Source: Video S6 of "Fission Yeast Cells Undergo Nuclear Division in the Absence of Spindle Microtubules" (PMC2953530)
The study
The authors treat fission yeast (Schizosaccharomyces pombe), whose nuclear envelope stays intact in mitosis, with the microtubule-depolymerising drug carbendazim (MBC), and ask what nuclei, chromosomes and spindle pole bodies (SPBs) do without a spindle.

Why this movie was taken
It tests a strain lacking Ima1, a deletion that disrupts kinetochore clustering at SPBs in most cells. Cells are cdc11-119 ima1Δ cut11-GFP; cdc11-119 blocks cytokinesis at high temperature. Cut11-GFP (grey, single panel) marks the nuclear envelope and also accumulates on SPBs in early mitosis. Cells grown at 25°C were shifted to 36.5°C for 1 h with 50 µg/ml MBC, then filmed at 36°C in MBC. The caption says a frame every 30 s for 30 min, but the file has 31 frames, so the true interval is unsure (30 s or 1 min). No clock is printed. Scale bar labelled 15, presumably µm.

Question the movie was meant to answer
Without spindle microtubules and without Ima1, how do the shape of the nuclear envelope and the Cut11-GFP signal behave over time?

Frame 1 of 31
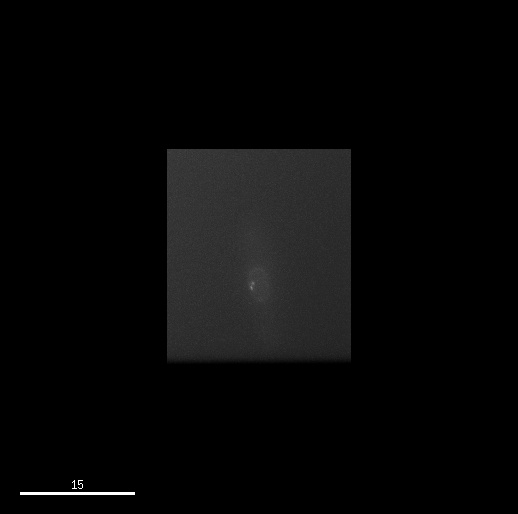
This cell has entered mitosis but has no working spindle to act on its nucleus. Cut11, a transmembrane nucleoporin, marks the closed nuclear envelope and also concentrates on spindle pole bodies (SPBs) in early mitosis, where other work shows it helps anchor them in the membrane. Here Cut11-GFP forms a faint oval rim about 3 by 4.5 µm and two brighter foci on one side, roughly 0.5 µm apart. These are most simply read as duplicated SPBs lying side by side.

Normally, microtubules growing between the SPBs would push them to opposite sides of the nucleus, and spindle elongation would then stretch the intact envelope into a dumbbell and divide it. MBC removes those microtubules, which probably explains why the poles remain together, although a single frame cannot exclude a cell that has only just entered mitosis.

Ima1 is an inner nuclear membrane protein, and its loss disrupts kinetochore clustering at the SPBs in most cells. Kinetochores are unlabelled, so their state in this cell is unknown. The cdc11-119 block prevents a septum from cutting through the nucleus. The experiment therefore asks whether the envelope can still change shape or divide without a spindle and without Ima1. For now it is a single smooth oval, with no constriction.

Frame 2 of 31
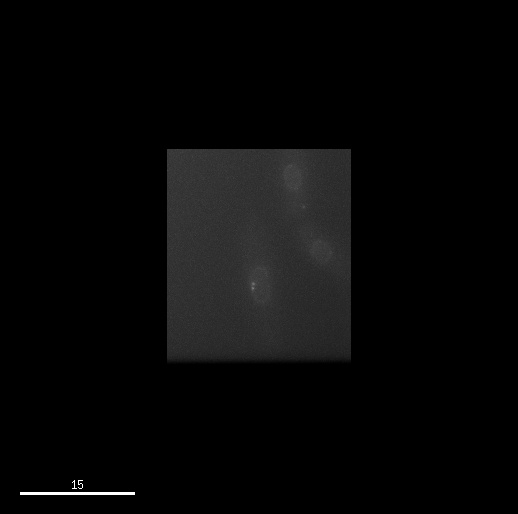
The mitotic nucleus keeps its two SPBs as a side-by-side pair: the Cut11-GFP foci remain about 0.5-0.6 µm apart on the same flank of the envelope. They look slightly rounder and more distinct, but have not moved apart measurably. This is what I would expect if MBC has removed the microtubules that push the poles apart, though one interval is too short to rule out slow separation. The envelope remains a single closed oval without a constriction. It may be slightly longer and narrower, but its rim is too faint to call that a shape change.

Two other nuclei come into view, probably because their cells drifted into the field or focus. Neither has a comparable bright SPB pair, so they are probably not in early mitosis. Faint cytoplasmic signal places them in two separate cells whose rounded ends face each other, so they are not the two nuclei of one binucleate cell; they may be recently divided sisters. The small isolated Cut11 spot lies near the end of one of these cells, away from its nucleus, and is unexplained.

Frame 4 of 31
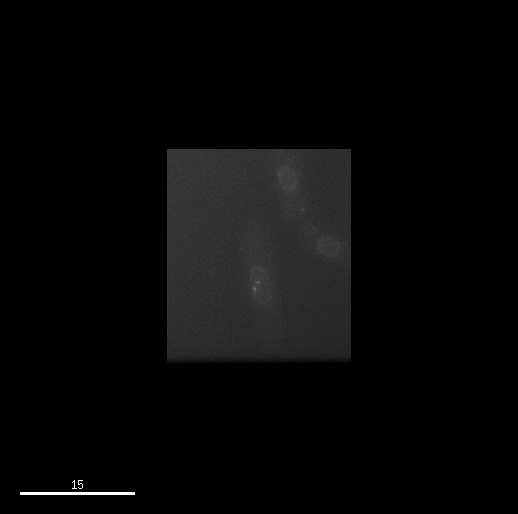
The mitotic nucleus's two SPBs have moved apart, so my earlier picture of poles held side by side no longer holds. Their Cut11-GFP foci go from about 0.6 to 1.0 µm apart in one frame interval, then keep that spacing while the pair tilts away from the nucleus's long axis and one focus comes to lie inside the rim. SPBs stay in the membrane in early mitosis, so that focus is probably on the upper or lower face of the envelope. In other work on fission yeast without microtubules, SPBs are proposed to move apart slowly within the nuclear membrane [PMC2953529], so drift in the membrane is the simplest reading. Residual microtubules could also push them, and nuclear rotation could exaggerate the separation in projection. The envelope remains a closed, unconstricted oval, so this modest movement has not visibly deformed it.

The other two nuclei stay about 10 µm apart while the line joining them turns roughly 10°. They lie in two separate cells, so neighbouring cells are shifting in the mount rather than one nucleus pair moving inside a shared cytoplasm.

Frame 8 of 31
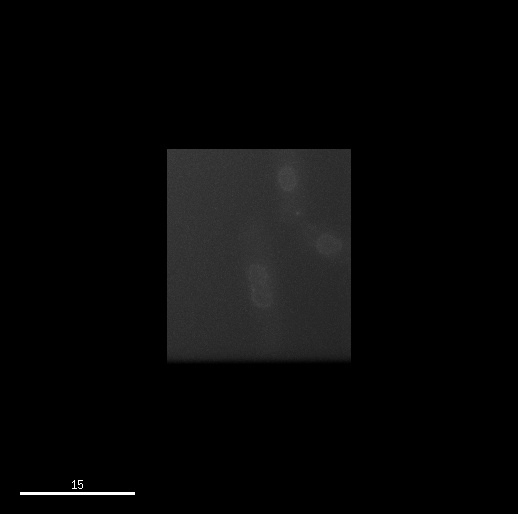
The nucleus is probably leaving early mitosis and beginning to lengthen without a spindle stretching it. Its SPBs drift from about 1.0 to 1.4-1.5 µm apart and come to lie obliquely across the nucleus, about 60° from its long axis. Their Cut11-GFP then falls by about two-thirds over two frames, leaving at most a faint trace on one flank, while the rim and the neighbouring nuclei hold their signal. Bleaching alone therefore fits poorly, though a focus shift could contribute. In normal mitosis Cut11 is specifically recruited to the SPBs from prophase until mid-anaphase [PMC5981266], so its loss here probably reports mitotic progression despite MBC.

The envelope meanwhile lengthens slightly, to nearly 6 µm, along the long axis of its rod-shaped cell, and stays nearly parallel-sided, with no reliable waist. A spindle would carry the poles toward the nuclear ends, so residual microtubules may have separated the SPBs but do not readily explain lengthening along a different line. Membrane expansion confined by the narrow cell, or chromatin movement, might drive it. The other two nuclei stay oval.

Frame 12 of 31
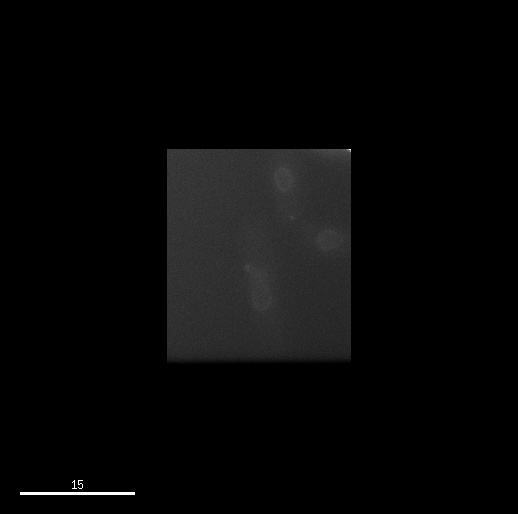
The mitotic nucleus is now deforming asymmetrically, pushing a small protrusion from one end of its envelope. One corner of that end projects first, the end then narrows, and by now it carries a small Cut11-positive knob, about 0.8-1 µm across. Knob included, the nucleus is about 6-6.5 µm long, while its opposite end stays broad and rounded.

The envelope can evidently keep changing shape after early-mitotic SPB foci have dimmed. In a companion movie of an MBC-treated *ima1+* cell, Cut11-lined knobs also sprout from one side of the nucleus just after the SPB foci fade, so a protrusion like this does not require loss of Ima1. Surplus membrane may be bulging where the envelope is weak, or an SPB may be tethering or pulling that corner. The knob's extra signal could be residual Cut11 at an SPB or simply strongly curved envelope seen edge-on. Poor kinetochore-SPB attachment without Ima1 could leave such a protrusion with little chromatin, but DNA is unlabelled. The knob still appears attached, so this is not yet fission. The other two nuclei stay oval.

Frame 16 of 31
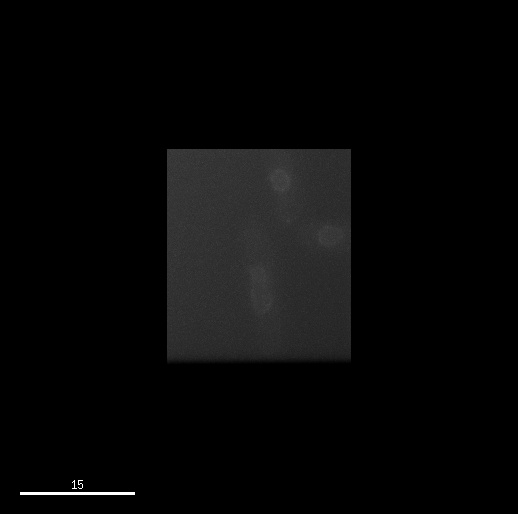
The nucleus takes its small protrusion back into the main envelope rather than pinching it off. The Cut11-positive knob flattens into a corner within one frame interval, briefly projects again, then merges into a blunt, narrower end. No detached Cut11-bounded body is left beside it, although one could lie out of focus. Such reversible bulging suggests a slack envelope with membrane to spare, pushed or tethered only transiently, whereas a spindle would keep extending it. The knob's lost brightness fits curved membrane flattening out, but an SPB moving out of focus would look similar.

The nucleus remains long, about 6.5-7 µm, and may now have a smaller lobe at the narrow end joined to a larger one by a slight indentation. Its rim is too faint to call this a constriction. Whether the narrow end contains chromatin is unknown.

The other two nuclei stay oval, so prolonged MBC and 36°C are not by themselves deforming every nucleus; the shape changes probably depend on mitotic state.

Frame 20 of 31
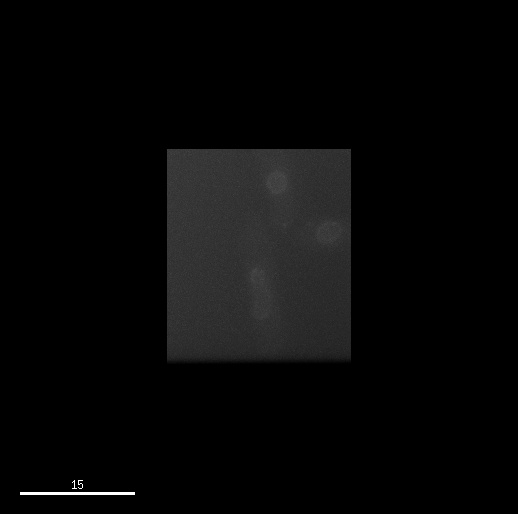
The nucleus now appears to be partitioning unequally without a spindle. It first becomes a smooth, slender sausage tapering at one end, so the slight indentation I noted earlier did not simply deepen. Within one frame interval that tapered end then becomes a small round lobe, about 1.7 by 2 µm, with Cut11 apparently outlining it even on the side facing the larger lobe. This outline persists, less crisply, into the current frame.

A rim between the lobes suggests that the envelope has drawn in to a narrow neck or even closed. Sharper focus may make this look sudden, since another nucleus's rim sharpens at the same moment. The lobes still touch, so fission is not proven. Overall length stays near 6.8 µm, which points to local constriction or membrane remodelling rather than continued pushing apart of the ends.

No bright SPB foci return, consistent with progression beyond early mitosis. How chromosomes are shared between the lobes remains unknown. The other nuclei stay rounded and undivided.

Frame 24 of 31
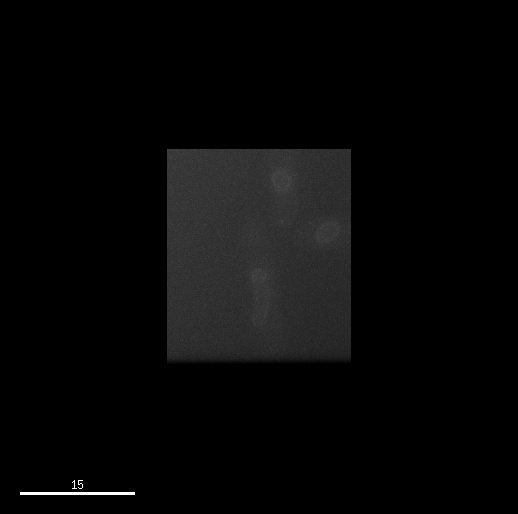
The nucleus keeps elongating and thinning without completing a visible division. Its length rises gradually from about 7 to 7.7 µm, almost entirely at the end away from the small lobe, while the larger portion narrows to about 2-2.5 µm and bends into a curved, tapering sausage. The small lobe persists throughout: Cut11 stays about a third brighter there than along the body, and the envelope narrows slightly where they meet. The rim crossing between them is clear in some frames and lost in others, so I cannot tell a neck that is still open from one that is nearly shut and drifting through focus.

A longer, thinner shape suggests that the envelope gains surface relative to its contents, probably through continued membrane supply during mitosis; in other work, blocking fatty-acid synthesis prevents the mitotic lengthening of the nucleus [PMC4813296]. Residual microtubules pushing from within could also lengthen it, but no SPB foci mark the ends, and a tilting nucleus would look longer too. Whether chromatin fills both portions is unknown. The other two nuclei stay rounded, so the elongation remains particular to the nucleus that was in mitosis.

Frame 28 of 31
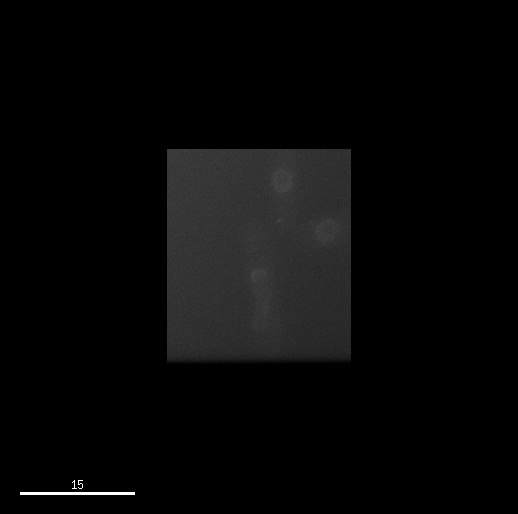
The nucleus now looks most like two unequal envelope-bound compartments, so nuclear division without a spindle becomes the likelier reading of the boundary I could not settle before. The small lobe rounds up gradually, and Cut11 now outlines it as a nearly complete ring about 2 µm across, including the side facing the larger portion. A closed envelope, or one joined by only a very thin neck, would relax into this shape under membrane tension.

The larger portion stays long but its rim fades into a haze, so the two parts probably lie at different depths, and a fine bridge could be hidden there. Spreading the same Cut11 over more membrane could also dim it. A kink and narrowing toward its far end eases within a frame or two, which again suggests a floppy envelope. The total length reaches about 8 µm, probably still growing at the far end, although that end is blurred.

The lobes have not moved apart, as expected if no spindle is pushing them. Chromosome content remains unknown, and the other two nuclei stay rounded.

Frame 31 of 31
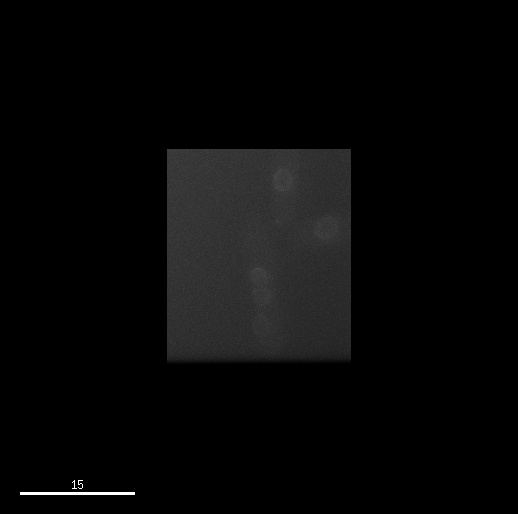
The mitotic nucleus is now drawing in at a second place, so its long portion becomes two lobes and my two-compartment reading needs revising to three apparent parts in a row. The long portion thins to a neck near where it kinked earlier. Within one more frame Cut11 outlines a rounded middle lobe about 2.5 µm across, and for almost 1 µm beyond it the signal drops close to cytoplasmic level before a fainter far lobe. The whole chain reaches roughly 9 µm along the cell's long axis.

That drop is the movie's strongest sign of separation, but it is seen in only the last frame. Multiple unequal constrictions suggest that an envelope with surplus membrane is beading, perhaps around separate chromatin masses. A single division plane set by two SPBs would not readily produce this. If Ima1 loss has scattered the kinetochores, more than two chromatin masses could form, but that is a guess. The small and middle lobes still touch, and thin tubes poor in nuclear pores could join any of them, so complete fission remains unproven.

The other two nuclei stay rounded. In this cell, then, extensive envelope remodelling proceeds without Ima1 and probably without a spindle; chromosome distribution and whether Ima1 loss alters the process cannot be judged here.

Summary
Fission yeast divides its nucleus inside an intact envelope, normally with spindle microtubules separating the SPBs and stretching the membrane. MBC should remove that force, though microtubules are not imaged here. Times run from the first frame and span the two possible intervals (30 s or 1 min).

At 0 min the mitotic nucleus is a smooth oval, about 4.5 µm long, with two Cut11-bright SPBs side by side. By 1-2 min they are about 1.0 µm apart, and they later reach 1.4-1.5 µm. Their Cut11 signal fades by 3.5-7 min, consistent with mitotic progression. A knob projects from one end (5.5-11 min) and is taken back (7.5-15 min). The nucleus lengthens along the cell axis and thins, and a small end lobe becomes distinct from 9-18 min and persists. By 15-30 min three apparent lobes span roughly 9 µm. Excess membrane probably permits this remodelling. Two nuclei in separate neighbouring cells, probably not in early mitosis, stay rounded and undivided.

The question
The movie answers partly. Without Ima1, and presumably without spindle microtubules, the envelope of this one nucleus changes from an oval (frames 1-4) to an elongated form (16-24) and then to unequal lobes (28-31). Cut11-GFP leaves the SPB foci by frame 8 but remains on the envelope, outlining the lobes. So strong deformation and apparent partitioning do not require Ima1 in this cell. Complete fission is likely but unproven: Cut11 falls close to cytoplasmic level between the middle and far lobes only in frame 31, the small and middle lobes still touch, and thin bridges could be missed. A companion movie of one *ima1+* cell in MBC follows a similar course: SPB foci separate to about 1 µm and fade, knobs form, and the envelope resolves into two lobes. One cell of each genotype, with different MBC pretreatment, cannot show whether Ima1 loss changes how often, or how, nuclei divide. Kinetochore clustering and chromosome distribution are not visible.

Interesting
First, the nucleus roughly doubles in length while narrowing, which suggests it gains surface relative to volume without a spindle stretching it. I am moderately sure, since tilt and defocus affect length. Three-dimensional imaging would measure surface and volume, and inhibiting fatty-acid synthesis with cerulenin would test membrane supply. Other work reports that this spindle-free division needs filamentous actin [PMC2953529], so latrunculin would test whether the deformation here does too.

Second, the SPBs separate despite MBC, ending obliquely, about 60° from the axis along which the nucleus elongates. The separation looks real, and other work proposes that SPBs move apart in the membrane without microtubules [PMC2953529], but residual microtubules or nuclear rotation are not excluded here. Labelled tubulin with a permanent SPB marker such as Sid4, tracked in three dimensions, would distinguish these and show whether SPBs sit at the lobes.

Third, the envelope makes a reversible bulge before lasting lobes, and ends with apparently three, where the *ima1+* companion cell made two. Lobes might persist only where chromatin fills them, and scattered chromosomes might give extra lobes; both are guesses. Labelled histone would test this, and repeatedly bleaching a diffusible nuclear GFP in one lobe would show whether the lobes are still connected.

